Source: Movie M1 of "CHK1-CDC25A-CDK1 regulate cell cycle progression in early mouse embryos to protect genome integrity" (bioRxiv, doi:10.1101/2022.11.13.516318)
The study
The authors use maternal knockout mice, kinase inhibitors, injected cRNAs and live imaging to ask how the timing of the first embryonic divisions is controlled in mouse, and how this relates to genome integrity.

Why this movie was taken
It tests whether the WEE/MYT kinases take part in the replication checkpoint in the first cell cycle. Zygotes from H2b-Egfp transgenic mice (CD-1 background) were given either DMSO (control, top row) or the WEE/MYT inhibitor PD0166285 (0.5 µM, bottom row, labelled 'WEE/MYT inh') at 21 h after hCG, when they were in late G1 or early S phase. Left panels: H2B-EGFP (cyan), which labels chromosomes. Right panels: transmitted light (gray) of the same embryo. Light-sheet microscopy, 3 µm optical sections, one time point every 10 min. The printed clock is time after hCG injection (h:min:s), from 22:50 to 36:00. Scale bar 20 µm.

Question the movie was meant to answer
What happens to the chromosomes and to the cell over this period, and when, in the control and in the inhibitor-treated zygote?

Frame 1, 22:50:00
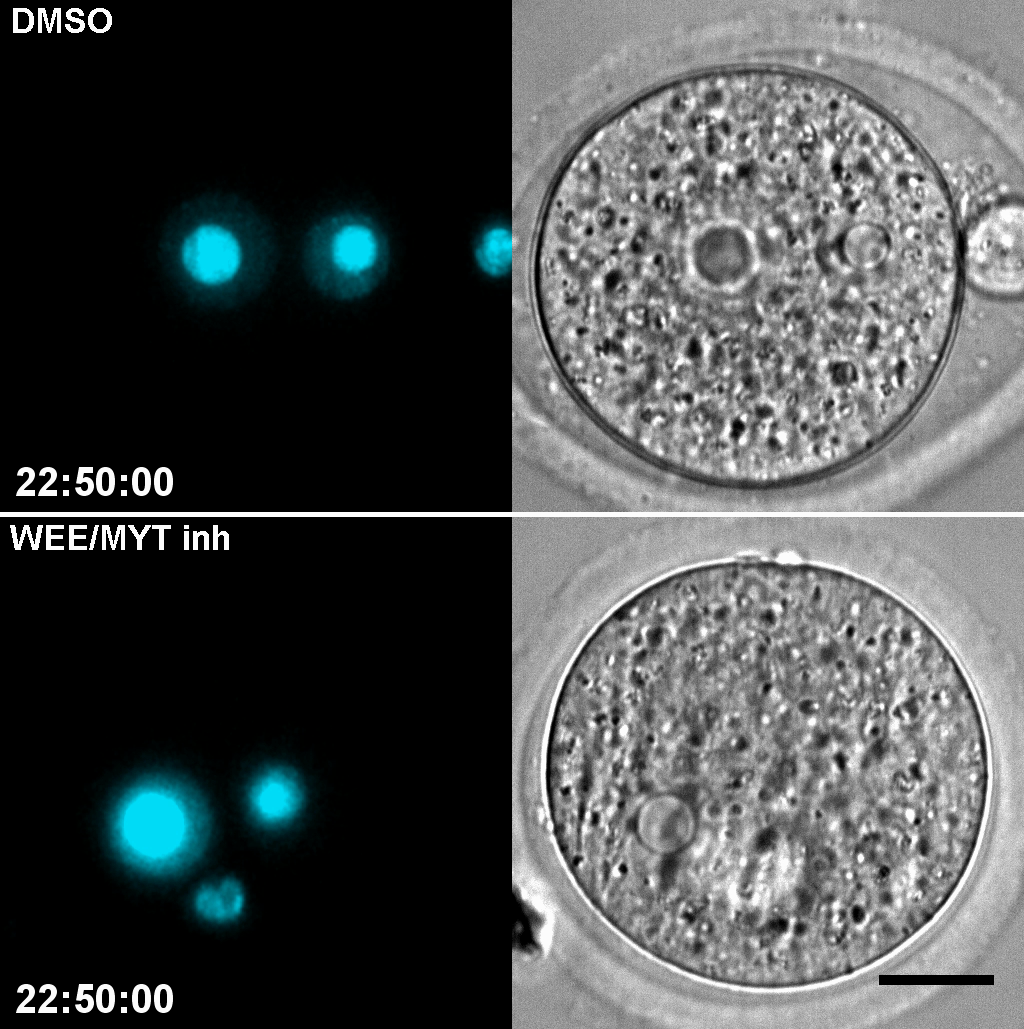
Each mouse zygote is a single cell about 75 µm across, carrying the maternal and paternal genomes in separate pronuclei. Normally both pronuclei replicate their DNA, migrate toward each other, then break down so that the chromosomes can condense, assemble on a spindle and segregate into two blastomeres. CDK1 with cyclin B drives that entry into mitosis. In other cells, WEE1 and MYT1 restrain CDK1 by phosphorylating it, and checkpoint signalling helps maintain this brake while replication is unfinished. PD0166285 removes the brake, so the experiment asks whether the zygote needs it to keep mitosis behind S phase.

Both zygotes are still in interphase. H2B-EGFP is confined to two rounded pronuclei in each, with no condensed chromosomes, and each cell is round and undivided. The signal is brightest in a compact core that matches a smooth round body in transmitted light, possibly a nucleolus precursor body holding histone. The third, mottled signal is polar body chromatin beside the control; in the treated embryo it is probably a polar body outside the transmitted-light plane. The larger pronuclei are probably paternal. Nearly two hours of inhibitor have not yet triggered mitosis here, although H2B cannot show how far replication has progressed.

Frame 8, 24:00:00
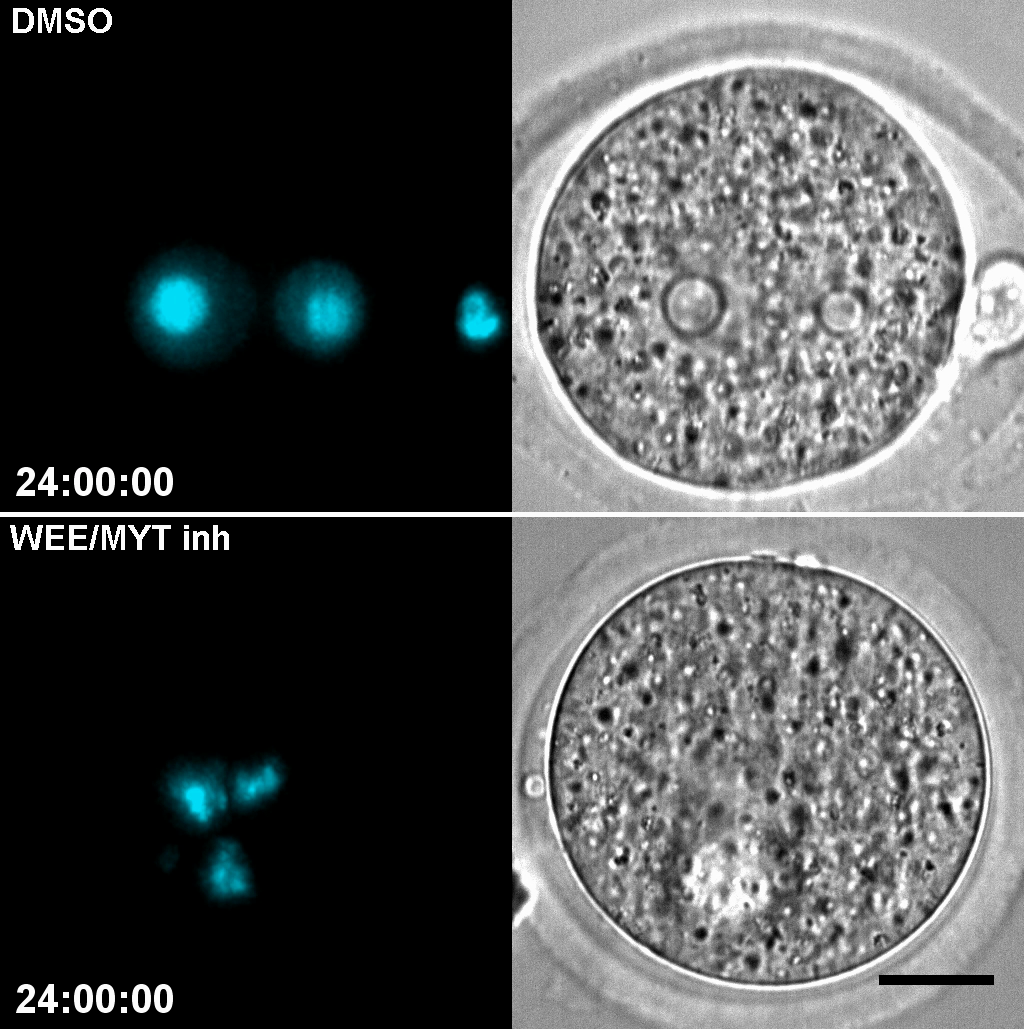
The treated zygote has entered mitosis early, while the control stays in interphase. In the treated cell the smaller pronucleus shrinks and dims by 23:30, while the larger is still round with its bright core. By 23:40 the larger one has lost its core and holds scattered H2B spots, and by 24:00 both chromatin sets are irregular clumps lying close together. This fits chromosome condensation with envelope breakdown. Unbound H2B-EGFP probably disperses into the cytoplasm as the core dissolves, which would explain the dimming.

The likely cause is CDK1 released from WEE/MYT phosphorylation and amplifying its own activation, since the larger pronucleus changes within about 10 minutes after a long lag. At roughly 2.5 h after inhibitor addition, replication is probably unfinished, though H2B cannot show this. The control's pronuclei remain round, swelling slightly, with their cores retained.

The third signal in the treated embryo overlies a granular patch, supporting an out-of-plane polar body.

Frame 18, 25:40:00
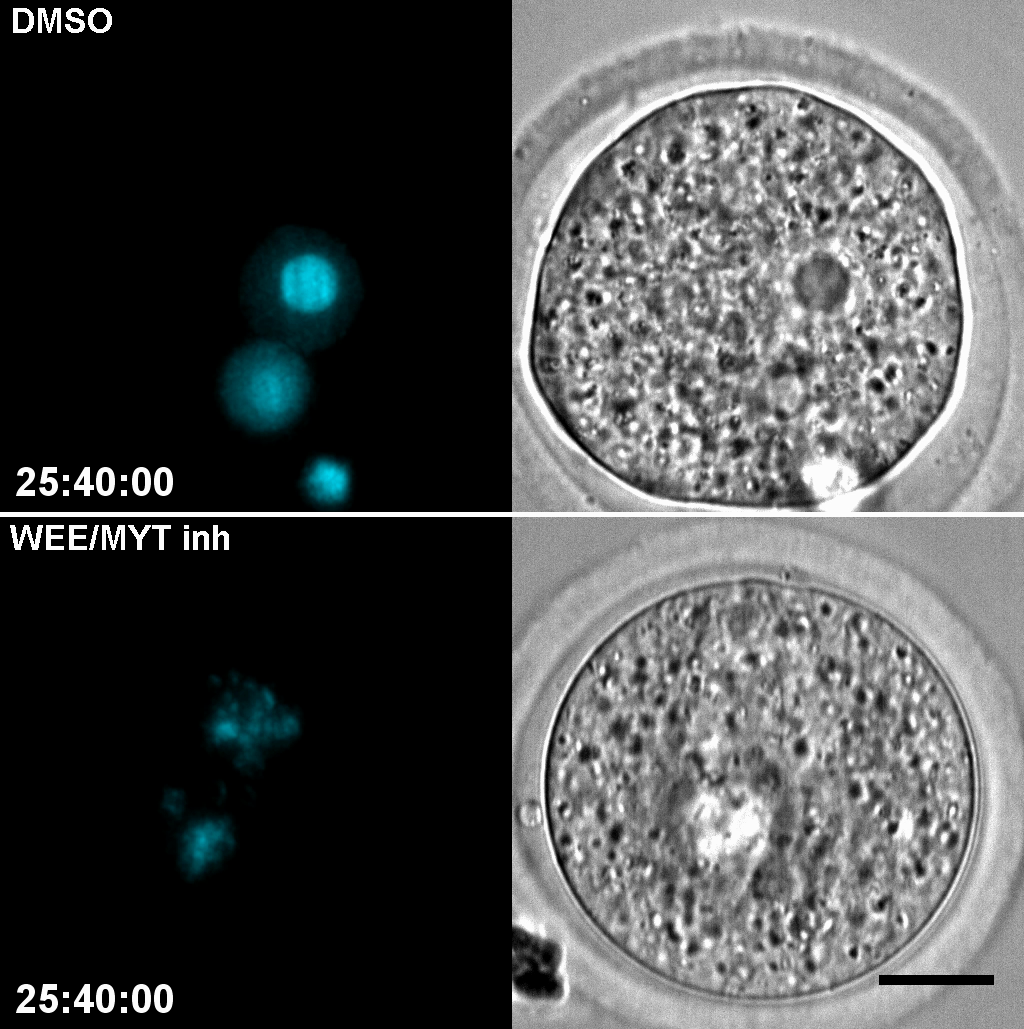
The treated zygote stays in a disordered mitosis. Its two chromatin sets gather into one cluster by 24:20, probably drawn together by microtubules, but no compact metaphase plate forms and the cell neither separates its chromatin nor cleaves. The cluster becomes U-shaped around 25:10, then loosens by 25:40 into many small H2B spots spread over about 15 µm. This resembles the "pulverised" chromosomes described when other cells condense DNA during S phase, although poor spindle attachment could also scatter chromosomes. Mouse first mitosis commonly takes about two hours, so 100 minutes does not yet prove arrest. The polar body chromatin, which moves with the granular patch, dims too, so fading alone is not evidence of chromosome loss.

The control remains in interphase, with both pronuclei round and their H2B-rich cores intact. Its polar body also changes position, so whole-embryo rotation may explain why the pronuclei appear to overlap at 25:20; true migration toward each other is unproven.

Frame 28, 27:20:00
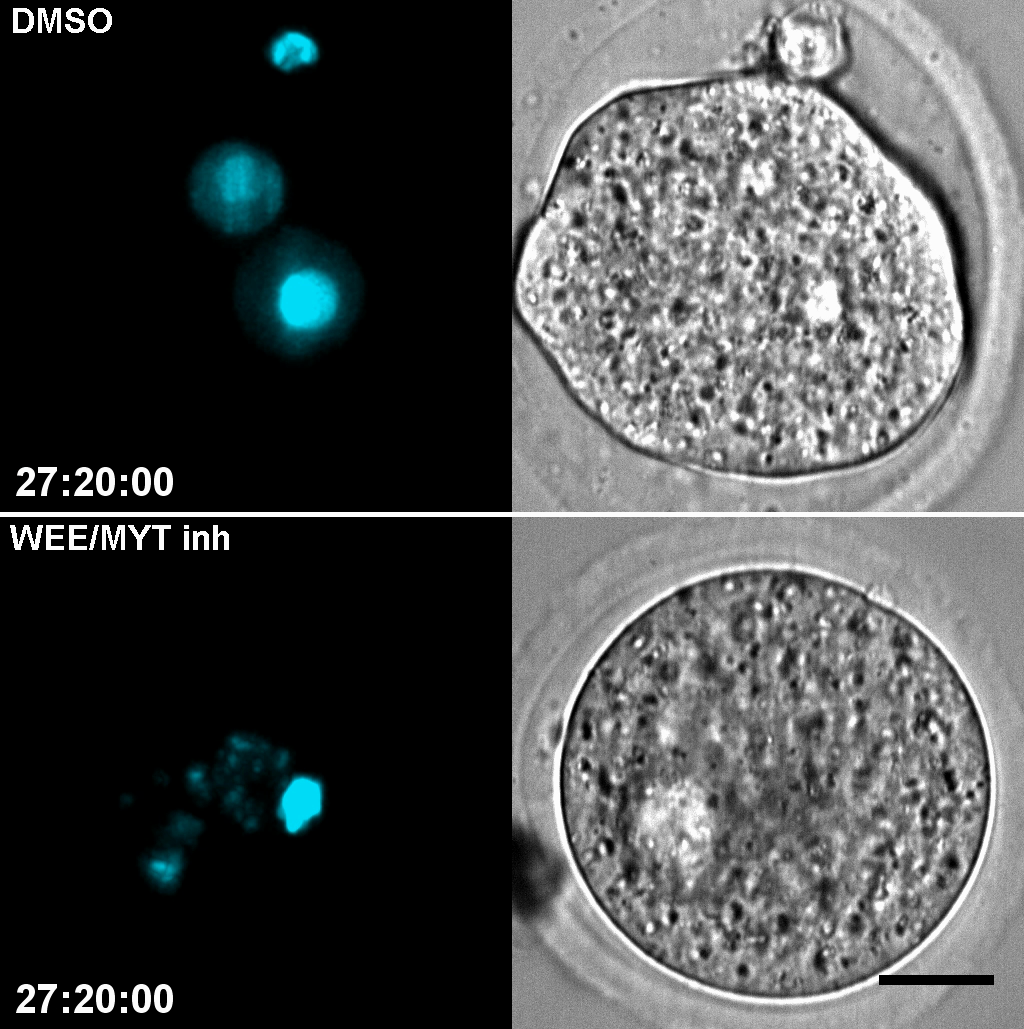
The treated zygote remains stuck in its disordered mitosis. More than three hours after condensation began, its chromatin is still separate H2B spots in a loose cluster with satellites, and the cell has neither formed a plate, segregated two sets nor cleaved. This outlasts the 90-120 minutes typical of the first mouse mitosis (PMC5575289), so a prolonged block is likely; damaged or poorly attached chromosomes could be sustaining the spindle checkpoint.

Around 26:30 the chromatin lies just under the cell surface, which flattens there, and at 26:40 pale cytoplasm bulges over it before the cell rounds again by about 27:00. In mouse oocytes, chromatin near the cortex induces actin-rich protrusions through Ran-GTP (PMC3690527), so this may be a brief response of that kind, though a shift of the embryo could exaggerate it. The intensely bright mass that arrives is not chromosomes gathering: at 26:40 it coincides with a dark particle outside the cell at its rim, and from 26:50 with a blurred shadow over the cell, so it is probably fluorescent debris.

The control is still in interphase, with both pronuclei and the bright core intact. The smaller pronucleus keeps mostly to the polar body's side as the embryo turns, supporting its maternal identity. Its cell surface becomes angular, perhaps through cortical contractility.

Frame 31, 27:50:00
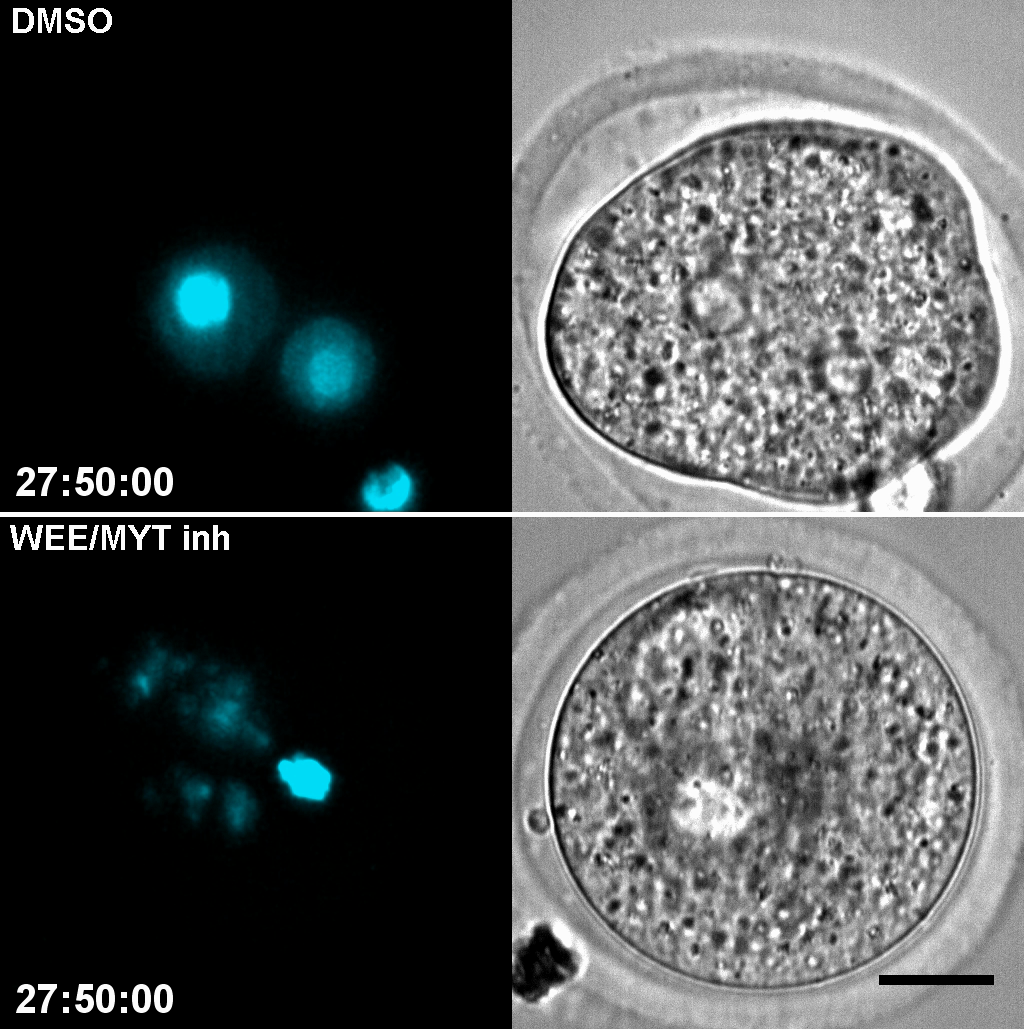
The treated zygote pulls its chromatin out toward the cell surface but does not divide it. Until 27:40 the H2B spots form a loose cluster about 15 µm wide with a few satellites; by 27:50 they are drawn into a ragged band about 30 µm long that reaches a pale region near the cortex. A second group of spots overlies the granular patch, where the polar body signal already lay at 27:40. The two groups are therefore probably the zygote's own chromatin and polar body chromatin, not two sets of chromosomes being separated, so nothing here demonstrates anaphase.

Microtubules pulling on poorly attached chromosomes could stretch the cluster this quickly. Surface vesicles hardly move, so gross rotation of the cell is small, but a tilt remains possible, and the bright external debris beside the chromatin cannot report it. The signal is hazier, perhaps from movement during the scan. No furrow forms.

The control stays in interphase, its pronuclei intact, with no clear further approach between them. Their order relative to the polar body holds as the embryo tumbles.

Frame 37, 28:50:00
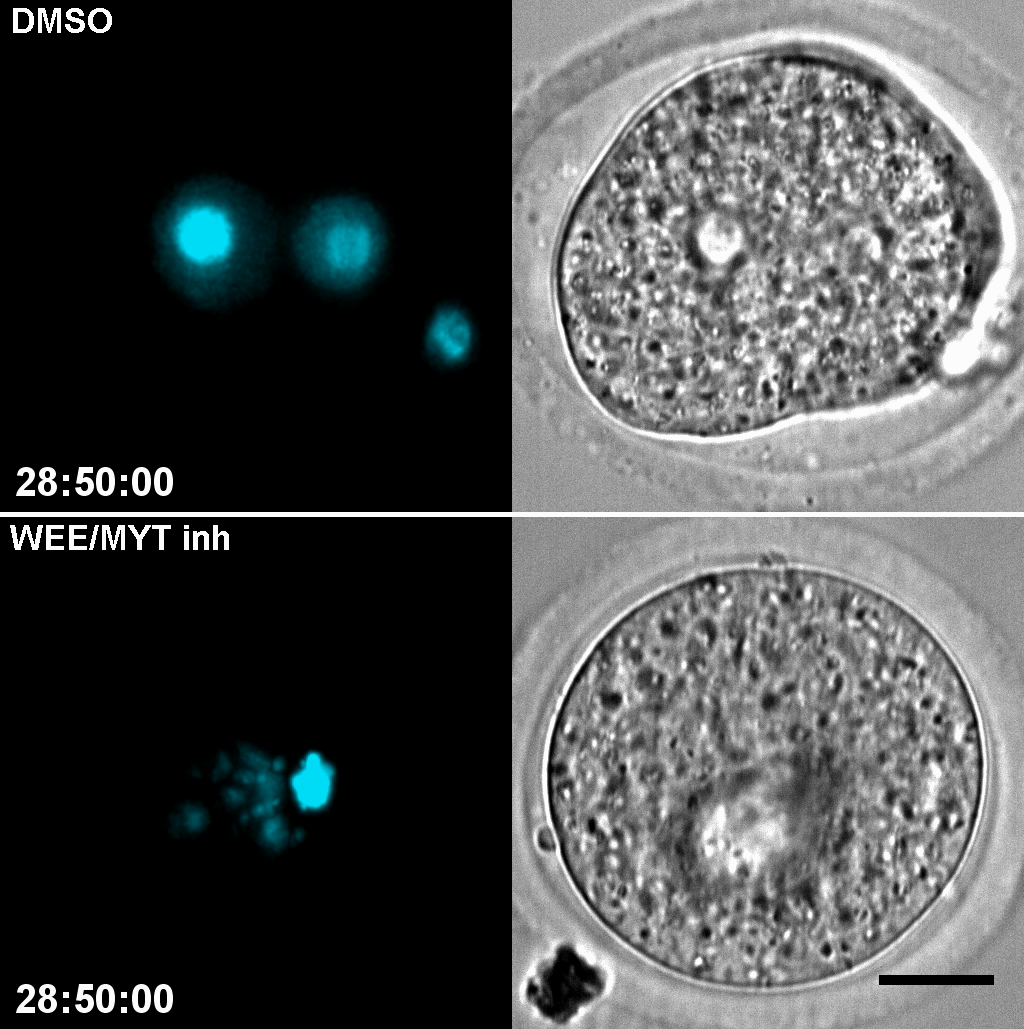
The treated zygote is still held in a disordered mitosis. The band seen at 27:50 is back in one loose cluster by 28:00, as expected if spindle forces tug on unattached fragments or the cell tilts, and unlike anaphase, which is normally irreversible once cohesin is cleaved and cyclin B destroyed. From 28:30 to 28:50 many small H2B spots persist beside the external debris, about five hours after condensation began, with no plate, re-formed nuclei or furrow. The H2B image at 28:20 is a repeat of the one at 26:40, so its spread-out spots and missing debris say nothing about this moment. CDK1 probably stays active, perhaps because damaged or unattached chromosomes sustain the spindle checkpoint; in human cell lines, inhibiting WEE1 also both advances mitosis and prolongs it (PMC5650293).

The control remains in interphase, with intact, core-containing pronuclei about 23 µm apart at both ends of the interval, so they have not measurably approached. Brief stripes in their cores probably reflect movement, not condensation.

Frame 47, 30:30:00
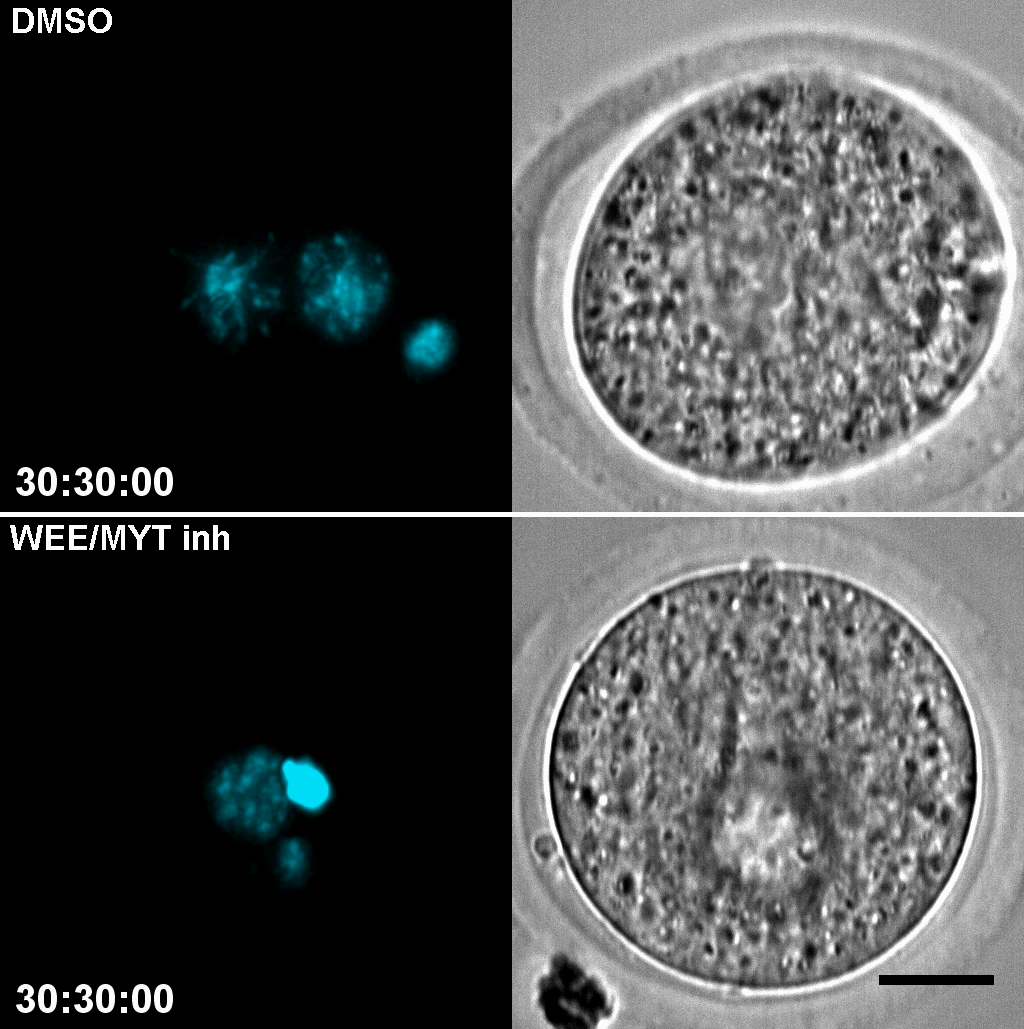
The control zygote now enters its first mitosis, nearly seven hours after the treated one. At 30:10 the larger pronucleus's core dims and H2B mottling appears around it. By 30:30 both cores are gone and thread-like chromosomes are resolved in two sets still about 20 µm apart. The larger pronucleus's chromosomes have drawn inward with arms radiating outward, suggesting envelope breakdown and capture by microtubules. The smaller set keeps a rounded outline, so it may be slightly behind. The angular cell has become round, consistent with mitotic cortical tension. These long, discrete chromosomes contrast with the fragments in the treated cell, supporting condensation after, rather than during, replication.

The treated zygote draws its chromatin together without dividing. From 29:40 its spots gather, and by 30:30 they fill a rounded domain about 15 µm wide with haze between them. This may be partial decondensation as CDK1 activity falls, but discrete spots persist inside it and no nuclear outline shows in transmitted light, so neither mitotic exit nor a nucleus is established. The smaller body beside it overlies the granular patch and is probably polar body chromatin.

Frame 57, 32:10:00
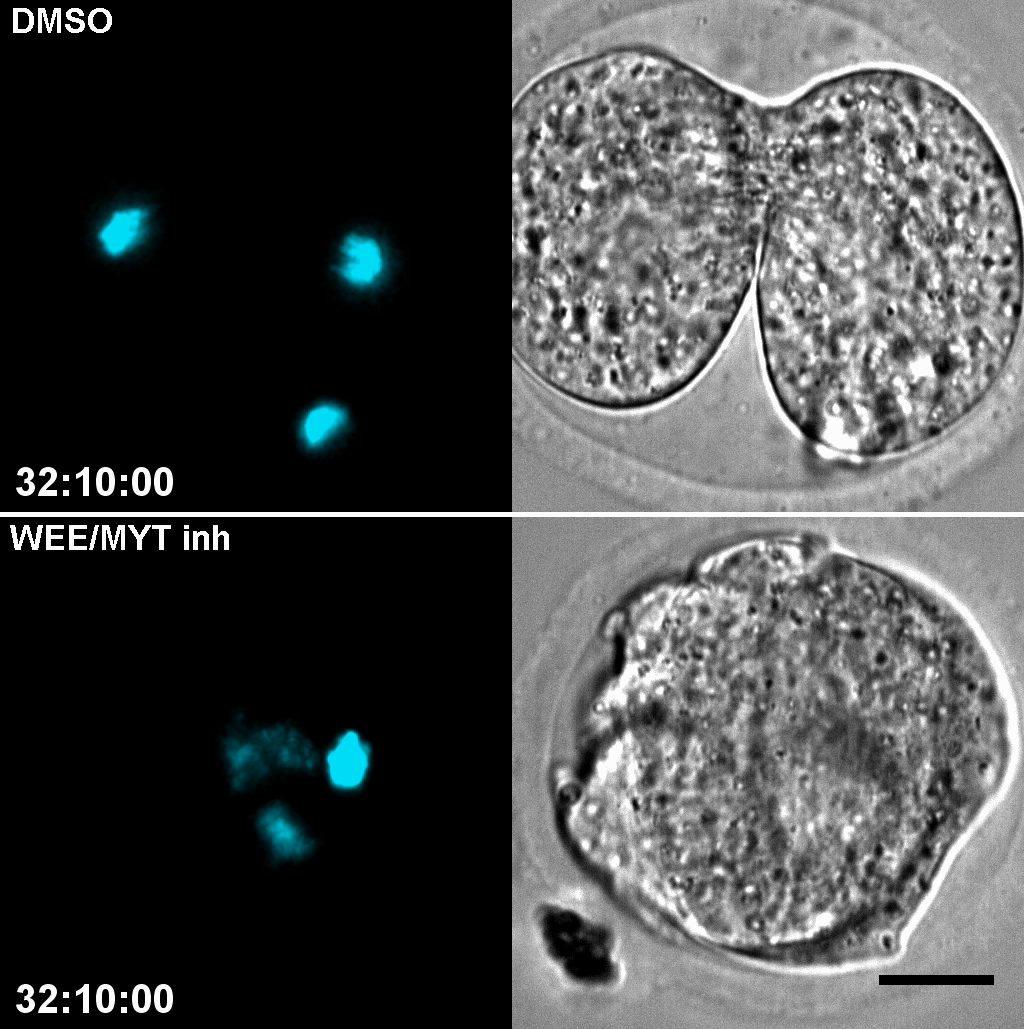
The control zygote completes metaphase and anaphase and is cleaving. Its parental chromosome sets come together by 31:00, while still distinguishable at 30:50, as expected when spindle microtubules merge the two genomes. They form a plate with protruding arms by 31:40, and at 31:50 it is a tight pair of parallel rows, probably aligned sister chromatids or the very start of their separation. By 32:00 anaphase has carried two sets about 26 µm apart, with arms trailing toward the middle, in an elongated cell just starting to furrow. By 32:10 they are about 40 µm apart, one in each forming blastomere, so cohesin loss, spindle elongation and deep furrowing all fit within 20 minutes. The furrow is deeper on the polar-body side and may not be complete.

The treated cell also changes. Its rounded chromatin domain narrows at 31:10, becomes irregular from 31:30, stretches into two linked lumps by 31:50 and is faint clouds by 32:10. The cell flattens away from the zona from about 31:40, then its surface becomes lobed and ruffled by 32:10 without a single furrow. The two bright bodies that swing away at 31:50 lie on the granular patch, so they are probably polar body chromatin. Disordered mitotic exit with misdirected contractility is likely, although degeneration is possible.

